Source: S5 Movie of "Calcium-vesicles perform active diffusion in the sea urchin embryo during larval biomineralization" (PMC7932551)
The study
The authors use lattice light-sheet microscopy to film calcium-bearing vesicles in 3D in live gastrula-stage sea urchin embryos (Lytechinus variegatus). They compare skeleton-forming (skeletogenic) with ectodermal cells, and control (DMSO) embryos with embryos treated with the VEGFR inhibitor axitinib (150 nM), known from earlier work to block skeleton formation.

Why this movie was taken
It is one of three example movies of VEGFR-inhibited embryos. Green is calcein, which marks calcium; embryos were grown in it and washed about 2–3 h before imaging, so vesicles loaded later are not labelled. White is FM4-64, marking cell membranes. The embryo is held in low-melting agarose. Single panel: a 3D volume (80–120 slices, roughly 40 µm across) projected from a fixed viewpoint. The caption places a large cluster of skeletogenic cells at bottom left. The number under the clock icon (1 to 200) appears to be a frame count, not time; intervals in the example movies were 3.26–6.12 s, the exact value here not being given. No scale bar is visible.

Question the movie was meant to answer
How do cells and calcium-containing vesicles behave over time when VEGFR is inhibited?

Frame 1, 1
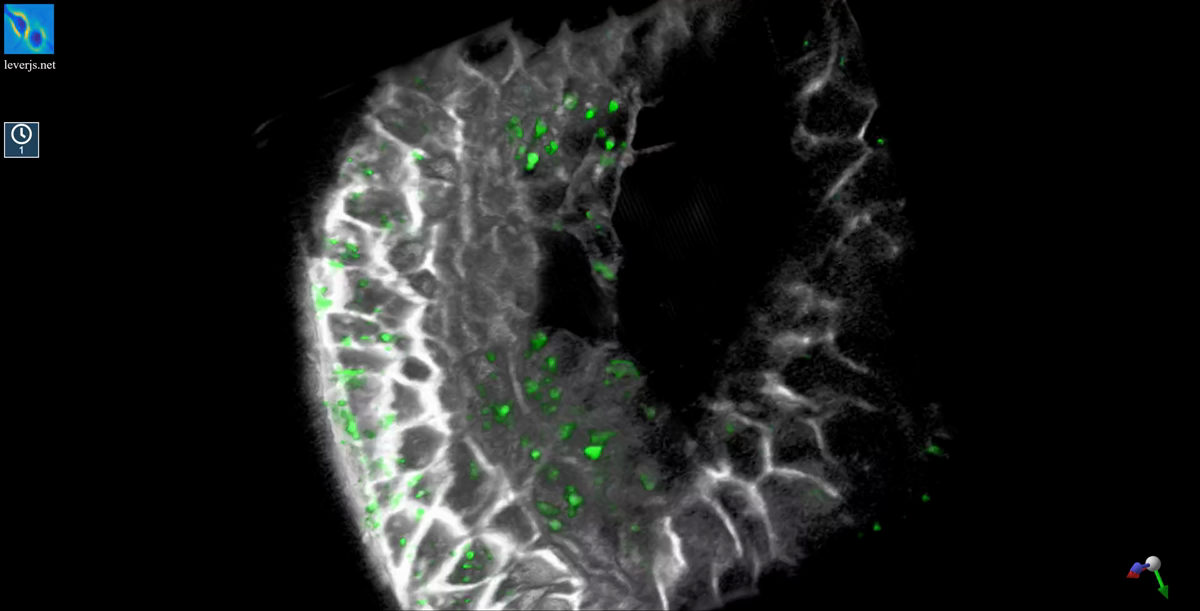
This is a sea urchin gastrula: an ectodermal epithelium surrounds the fluid-filled blastocoel, where skeletogenic cells gather. From other work, ectodermal cells secrete VEGF, and skeletogenic cells, which carry its receptor, respond by clustering and building calcite spicules. They take up calcium, concentrate it in vesicles, and are thought to deliver mineral into a spicule compartment within their shared, syncytial cytoplasm. Axitinib blocks the receptor, so the movie asks whether cells and calcium vesicles still move normally when that signal is lost.

At this moment the skeletogenic cells hold calcium but show no recognizable spicule. The large cluster against the inner face of the ectoderm is packed with calcein-positive bodies, several larger and brighter than most in the ectoderm, and no continuous calcein-labelled rod or triradiate joins them. Calcium loading thus evidently persists under inhibition, although mineral deposited after the calcein wash could be missed. A second calcein-rich group, probably also skeletogenic, lies farther along the wall, with a thin cellular strand and fine processes reaching into the blastocoel.

The ectodermal cells are tightly joined, with FM4-64 outlining their borders, and contain smaller scattered vesicles, so calcium storage is not exclusive to skeleton makers. One frame cannot reveal motion.

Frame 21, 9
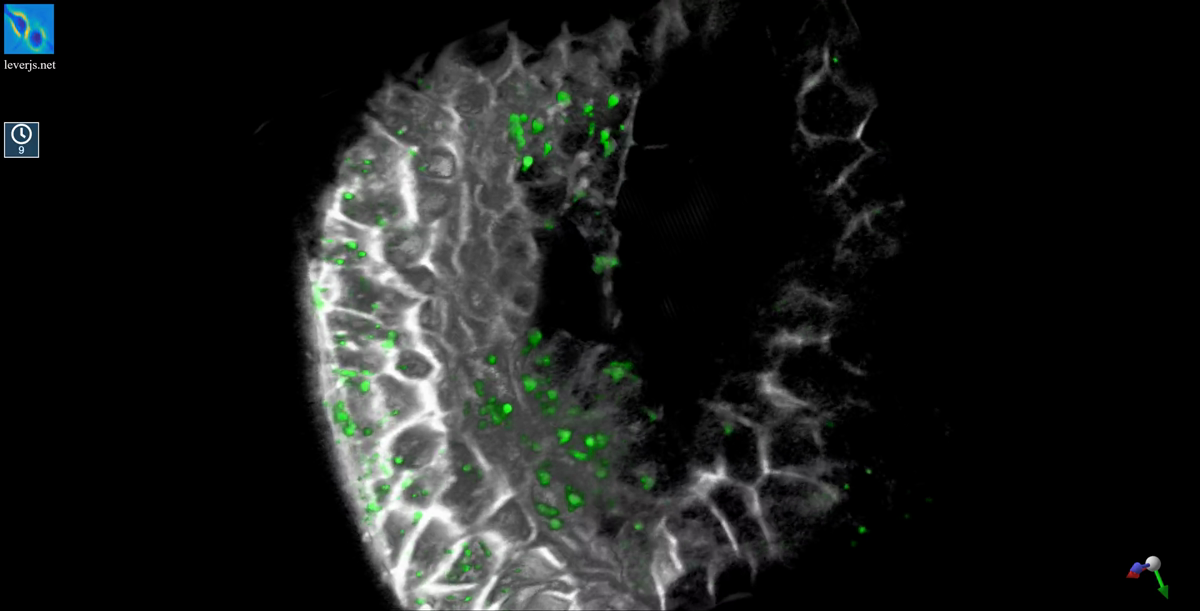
The inhibited skeletogenic cells keep their calcium vesicles moving while the cells themselves hardly shift. Eight imaging steps have passed, roughly 25 to 50 seconds if the interval matches the other example movies. In the large cluster, the brightest calcein body goes from one angular mass to two adjoining bodies, then to several smaller ones. This suggests that closely packed vesicles are rearranging or separating, though a turn in depth could look similar, and fusion or fission cannot be shown. Their neighbours mostly jostle within a small area, with no shared direction toward a spicule.

In the strand bordering the blastocoel, a small vesicle brightens early and is lost midway, probably carried out of view, while a larger calcein body stays near the same spot. The strand itself is subtly remodelled, as expected of a motile cell extension. Ectodermal vesicles also reposition within cells whose borders hold steady. Cytoskeletal transport or cytoplasmic stirring could drive this; either way, VEGFR activity is evidently not required for vesicle movement.

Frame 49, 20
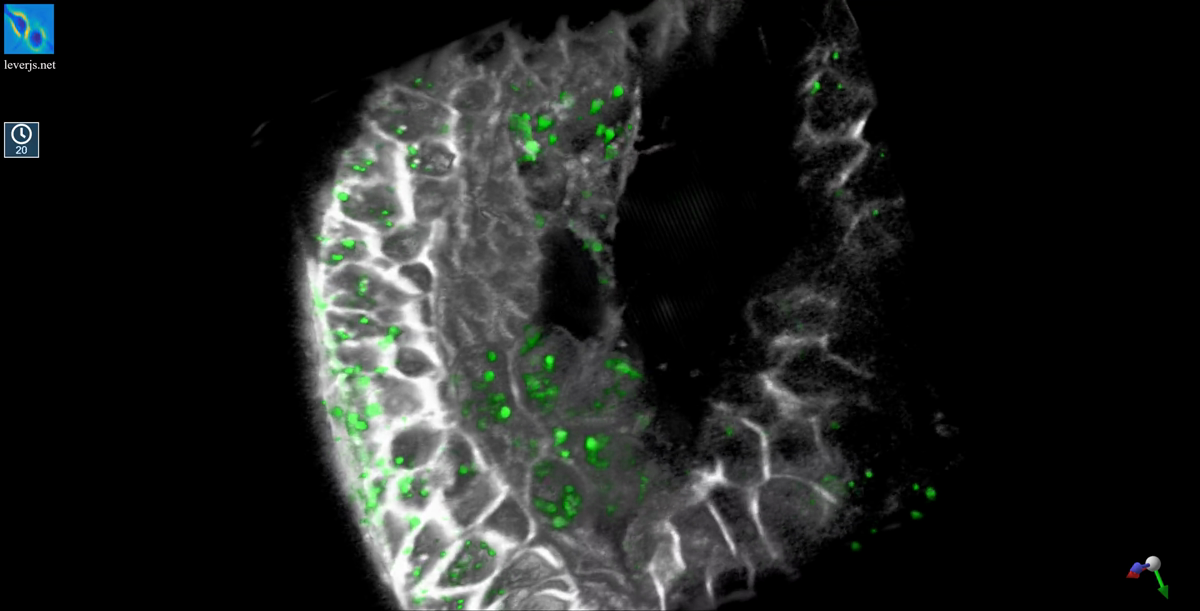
The skeletogenic cells still extend and reshape processes with VEGFR blocked. Over eleven steps, perhaps 35 to 70 seconds, the far end of the strand bordering the blastocoel broadens and comes to lie against the large cluster, so the gap beside it appears bridged. This may be a new contact between skeletogenic cells, but membrane fusion cannot be seen. The strand's larger calcein body gives way to several smaller ones spread along it, consistent with vesicles separating or travelling within the process.

In the cluster, the bright neighbouring bodies gather into an angular mass, then loosen again. This favours reversible crowding over the lasting separation my earlier note considered. FM4-64 now outlines rounded cells around some vesicle groups, but more of the opposite wall also appears, so the embryo has probably shifted in depth, which could contribute to all these changes.

Ectodermal vesicles keep jostling within stable borders. A few calcein spots late on coincide with FM4-64, possibly endocytic membrane, or overlap in projection.

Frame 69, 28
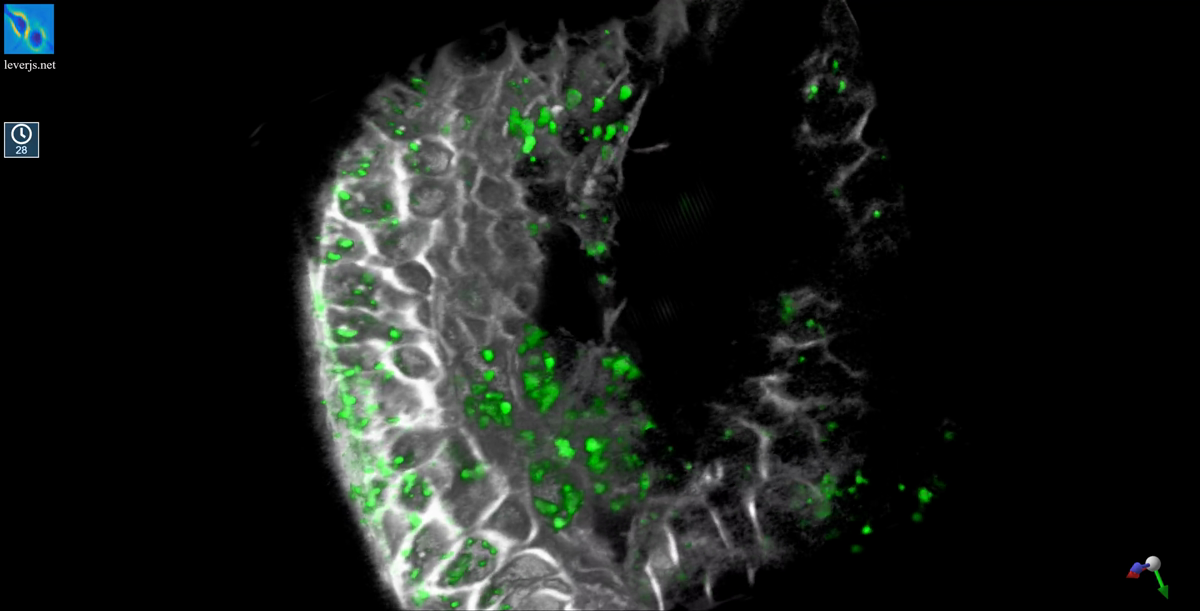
The skeletogenic cells keep their vesicles in local motion, but the process linking the two groups does not consolidate. Over eight steps, roughly 25 to 50 seconds, the strand's broad foot narrows to a slender spike planted on the large cluster's surface, with a straight free prong pointing into the blastocoel. The strand above it looks thin and is interrupted by the end. The contact I suggested earlier may therefore be partial or transient, as expected of exploratory filopodium-like processes; because the spike stays on the cluster, it may partly belong to the cluster's own cells. Weaker FM4-64 could hide a thin bridge. Two calcein bodies in the strand stay almost in place, so no delivery into the cluster is seen.

Within the cluster, the brightest neighbours change outline yet remain separate, again fitting confined jostling. Calcein appears stronger throughout while FM4-64 fades; with external calcein washed out, display scaling is likelier than new uptake. The opposite wall gains more than the cluster, however, so calcein-rich cells there are probably also moving into view. No spicule-like rod has formed.

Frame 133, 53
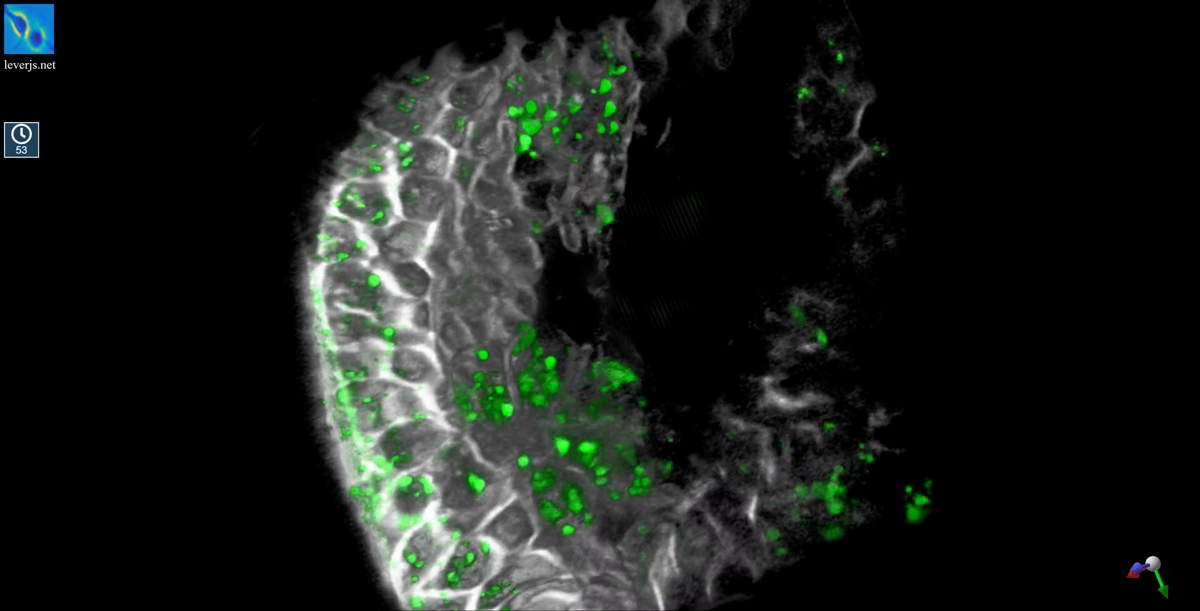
The skeletogenic cells seem to be withdrawing the thin link to the large cluster while putting out new protrusions nearby. Over 25 steps, roughly 80 to 150 seconds, the strand thins to faint fragments. Its larger calcein body moves gradually toward the second group, away from the cluster, while a smaller one below it is lost from view late on. This fits retraction carrying vesicles back with the process, and strengthens my reading that the contact was transient, though FM4-64 may miss a fine thread. Late in the interval, looped, finger-like membrane appears beneath the second group, probably new lobes or filopodia. Protrusive activity therefore persists with VEGFR inhibited, but yields no stable bridge.

In the cluster, the brightest two bodies stay side by side while neighbouring vesicles spread and regroup, consistent with confined motion. On the opposite wall, a third set of large, crowded calcein bodies fills in step by step; a skeletogenic group coming into view is likelier than new loading. One ectodermal vesicle becomes large and bright within an otherwise steady cell; coalescence or movement in depth could explain that. No spicule-like rod appears.

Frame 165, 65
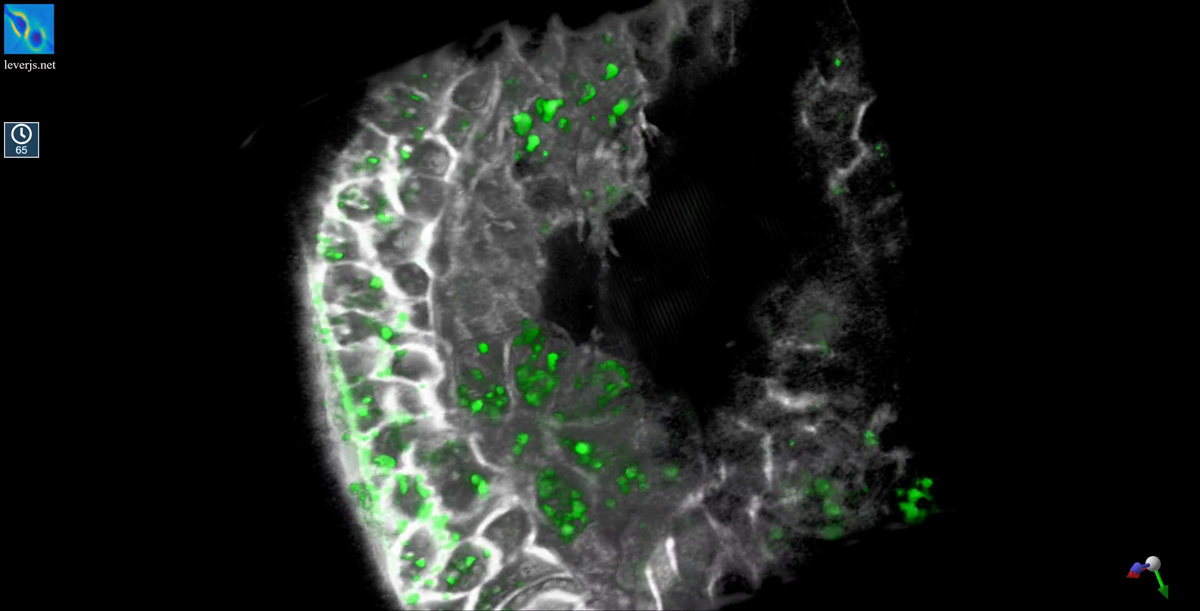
The second skeletogenic group keeps its surface active as the link to the large cluster all but disappears. Over twelve steps, perhaps 40 to 75 seconds, the strand is reduced to faint traces, while the group's blastocoel-facing and lower edges become ruffled and spiky, with short filopodium-like processes. This supports retraction, probably with actin-driven protrusion continuing, though none of the new processes reaches the cluster. The calcein body drawn back with the strand dims about midway and leaves only small, faint spots, so it probably moved in depth or dispersed; delivery or release cannot be inferred.

Within that group, scattered vesicles crowd into elongated clumps, then appear as fewer, larger bodies. Close packing or fusion could produce this. In the large cluster, one of the two bright neighbours is lost late, correcting any impression that they were a stable pair, yet most vesicles still jostle within rounded cell outlines. Ectodermal borders hold steady, and still no spicule-like rod has formed.

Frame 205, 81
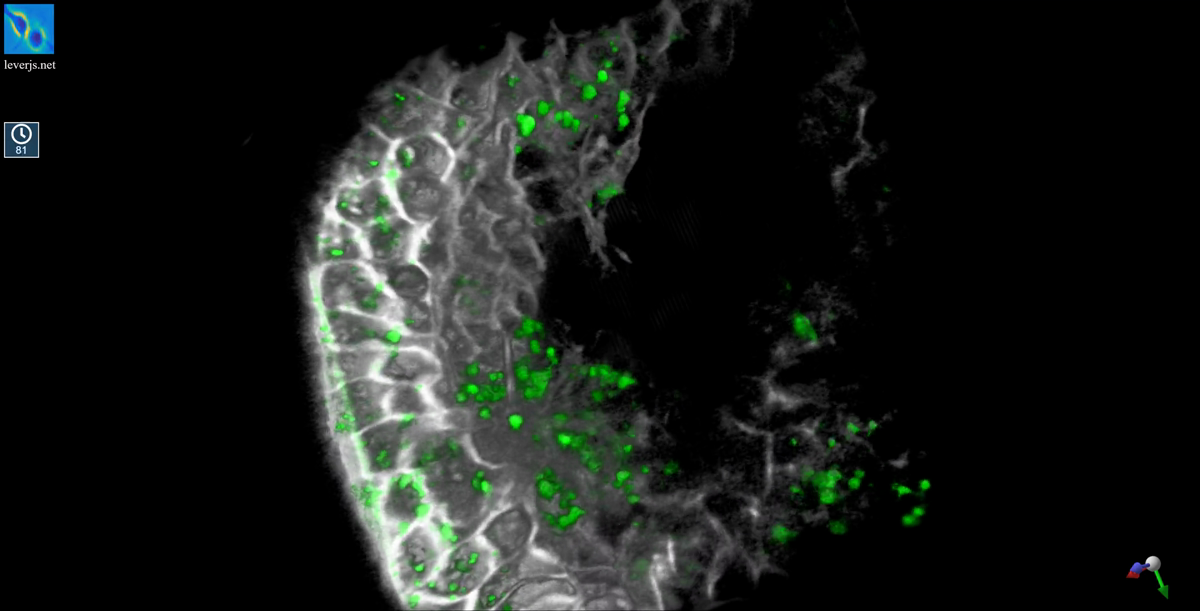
The second skeletogenic group continues to probe the blastocoel with VEGFR blocked. Over sixteen steps, perhaps 50 to 100 seconds, its lower prongs shorten partway through while a thick, finger-like process swings toward the nearby ectodermal wall and a small sheet on the blastocoel side folds into a spike. The group then withdraws the sideways finger and extends a tuft of branched processes toward the large cluster without reaching it. The old link's last traces are lost before this tuft lengthens, so protrusion and withdrawal probably alternate as actin-based processes are rebuilt, and their direction changes as well. Receptor inhibition has not abolished this exploration, though no lasting connection forms.

The group's vesicles crowd into a few elongated clumps, then reappear as more numerous, separate bodies. This favours reversible packing over the fusion I considered earlier. In the large cluster, one bright body persists near the cell borders while another dims, and vesicles in the blastocoel-facing cell gather along its rim.

Calcein fades and returns in both the cluster and the opposite wall as FM4-64 shifts the other way, so depth or display scaling is likelier than calcium uptake. No spicule-like rod appears.

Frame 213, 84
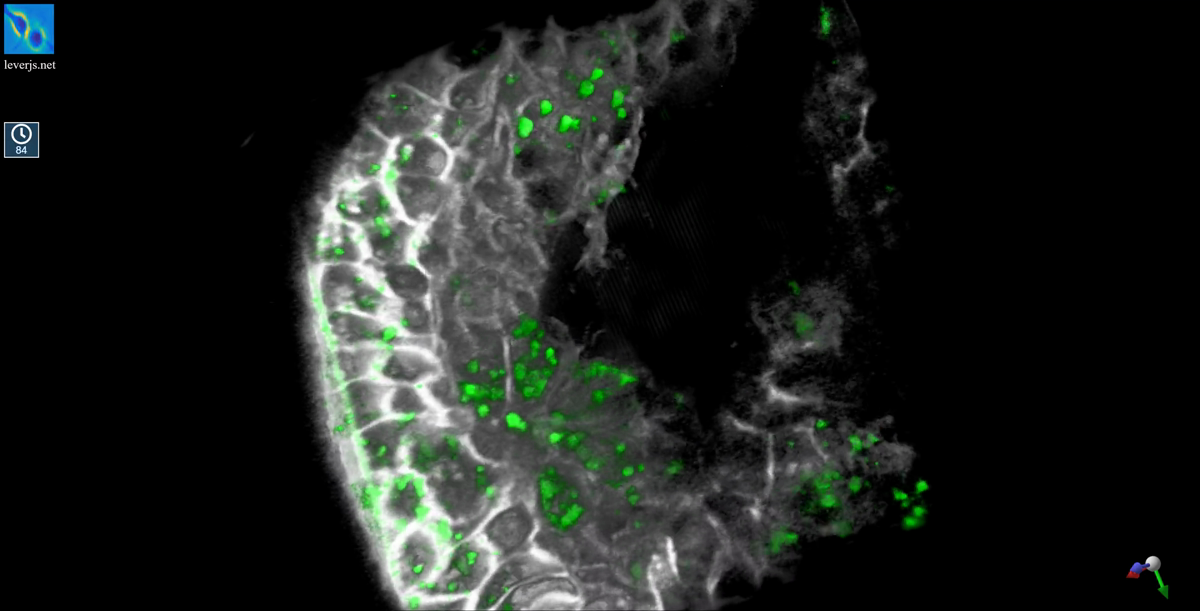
The second skeletogenic group is already reshaping the tuft it had just extended. Within three steps, perhaps 10 to 18 seconds, the tuft's splayed, finger-like ends bend and shorten into a blunter foot with small spikes, still short of the large cluster. Such rapid turnover probably reflects actin-driven filopodia probing and partly collapsing, and it supports the alternation I proposed at clock 81.

In the large cluster, the bright body near the cell borders gains a close neighbour by the end, while vesicles in a lower cell form a more compact oval group, bright along its rim. Both fit local repacking; fusion cannot be inferred.

Across the blastocoel, FM4-64-labelled membrane fills in as one calcein body dims, so a small depth shift or changed display scaling is likelier than calcium release. Ectodermal borders hold, and no spicule-like rod appears.

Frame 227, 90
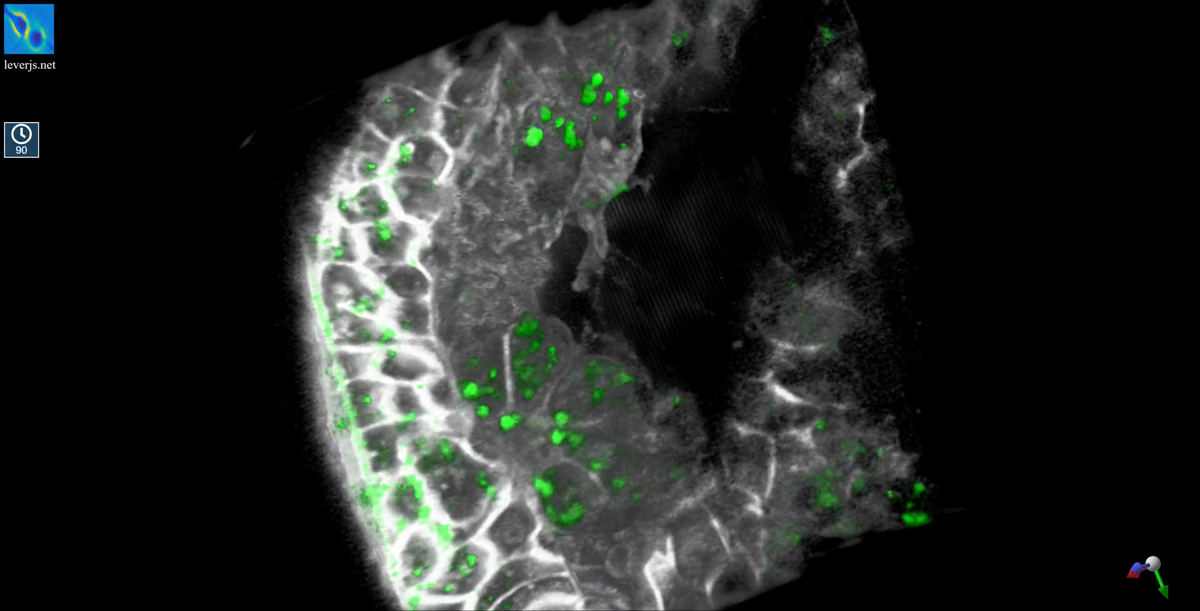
The second skeletogenic group rebuilds its probing process: over six steps, perhaps 20 to 37 seconds, the blunt foot first keeps fine forked ends, then lengthens into a narrower finger aimed at the large cluster. A short spike also projects sideways into the blastocoel from the same group. The cluster bears fine processes on its facing surface. In the last steps a very faint thread lies between the two sides, so a fine filopodium may already span the gap, but the finger itself does not reach the cluster. Probably actin-driven, this renewed growth supports repeated extension and collapse without VEGFR signalling, still with no stable link.

In the cluster, a second bright calcein body comes to sit beside one near its centre, while vesicles around the rim of the lower cell condense into fewer, brighter clumps. The second group's vesicles also draw closer together. Local crowding explains these changes without requiring fusion.

Membrane at the cluster's blastocoel margin fills in abruptly as calcein dims, most strongly across the blastocoel. That single-step, opposite change suggests display scaling, not calcium release. No spicule-like rod appears.

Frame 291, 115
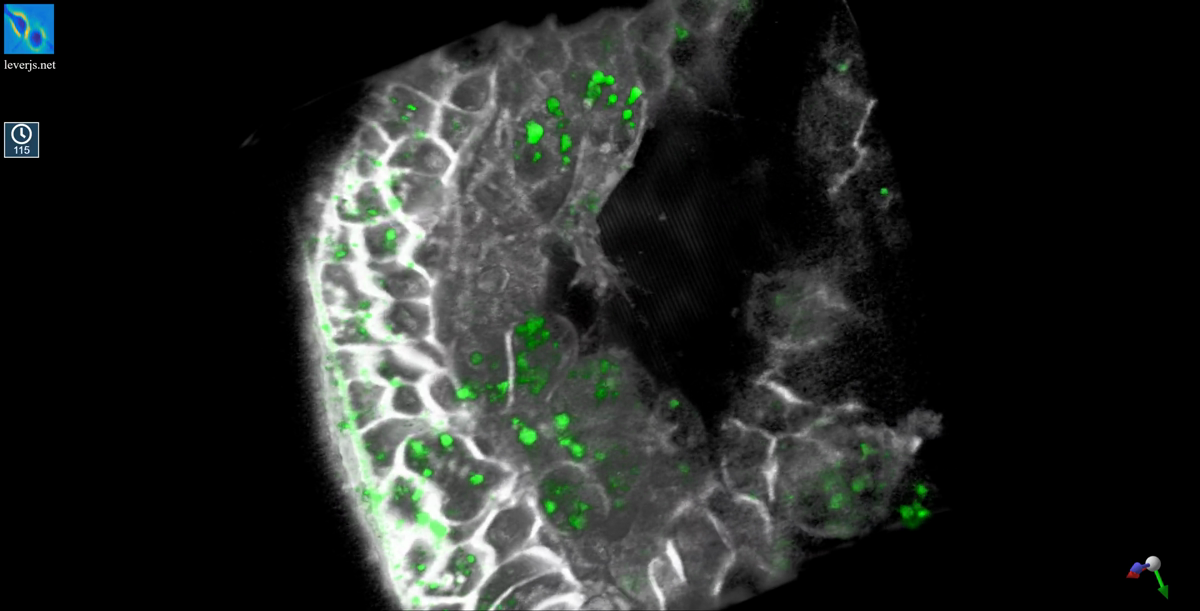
The second skeletogenic group turns its narrow finger into a broader, growth-cone-like process with VEGFR blocked. Over 25 steps, perhaps 80 to 150 seconds, the finger's tip first splays into a forked foot, then sprouts fine filopodia. The process thickens toward the cell body and ends as a tapered sheet with a fan of spikes. Actin probably drives this: branched networks could widen the sheet while bundles support the spikes. Around the middle of the interval a faint filament runs from the foot across the gap to a process on the large cluster, and similar faint threads show on and off afterward. Filopodia therefore probably touch, although the broad sheet itself does not, and overlap in depth could mimic contact.

Within the cluster, vesicles crowded along the lower cell's rim spread apart inside its rounded outline, showing that their earlier condensation was reversible. Other vesicles stay packed beside a straight membrane between two cells, without visibly crossing it, so movement remains local. A large cell in the adjoining ectoderm acquires a crisper, rounder outline and several distinct, bright calcein bodies, perhaps by clustering or movement in depth. No spicule-like rod appears.

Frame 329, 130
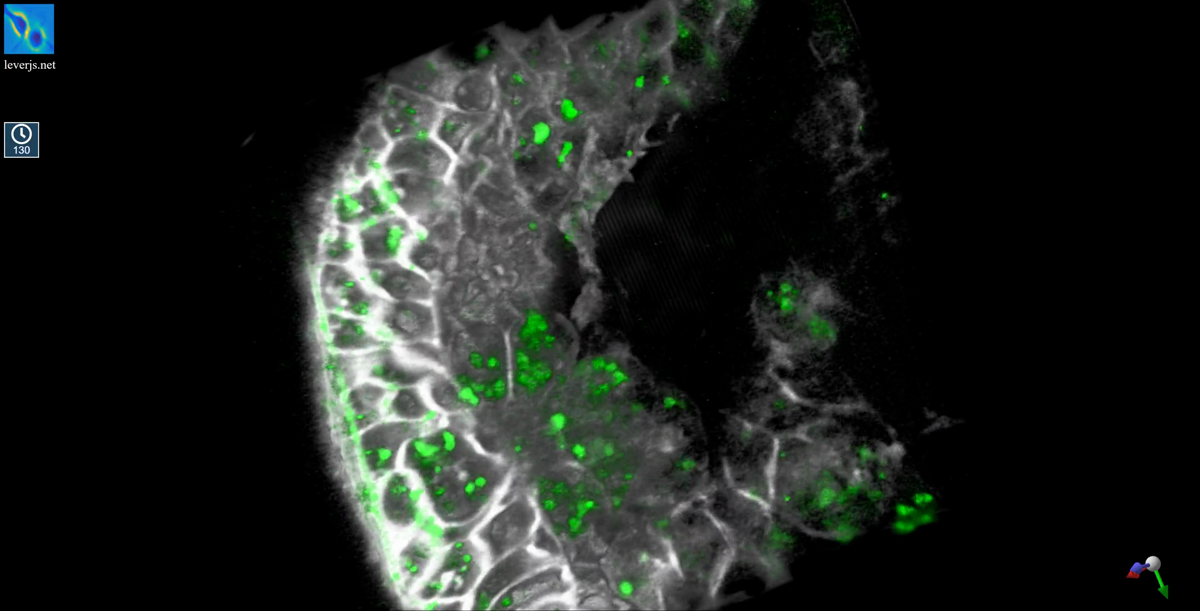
The second skeletogenic group now spans most or all of the gap to the large cluster with VEGFR blocked. Over fifteen steps, perhaps 50 to 90 seconds, its spiky sheet first narrows and lengthens, then fine filopodia from its forked tip appear to reach the cluster's surface. The process thickens along that path and ends in a swollen tip beside the cluster's upper cells. Filopodia probably probed and adhered first, with cytoplasm and membrane following. This qualifies my earlier emphasis on failed bridging, although overlap in depth could mimic contact and fusion cannot be seen. In other sea urchin studies, such contacts precede the shared skeletogenic syncytium.

No calcein body visibly crosses. Small spots lie higher in the process, while the second group's blastocoel-side vesicles thin out one by one, probably dispersing or leaving view, and that margin becomes ruffled and spiky. The late, widespread calcein gain with weaker FM4-64 again suggests display scaling. No spicule-like rod appears.

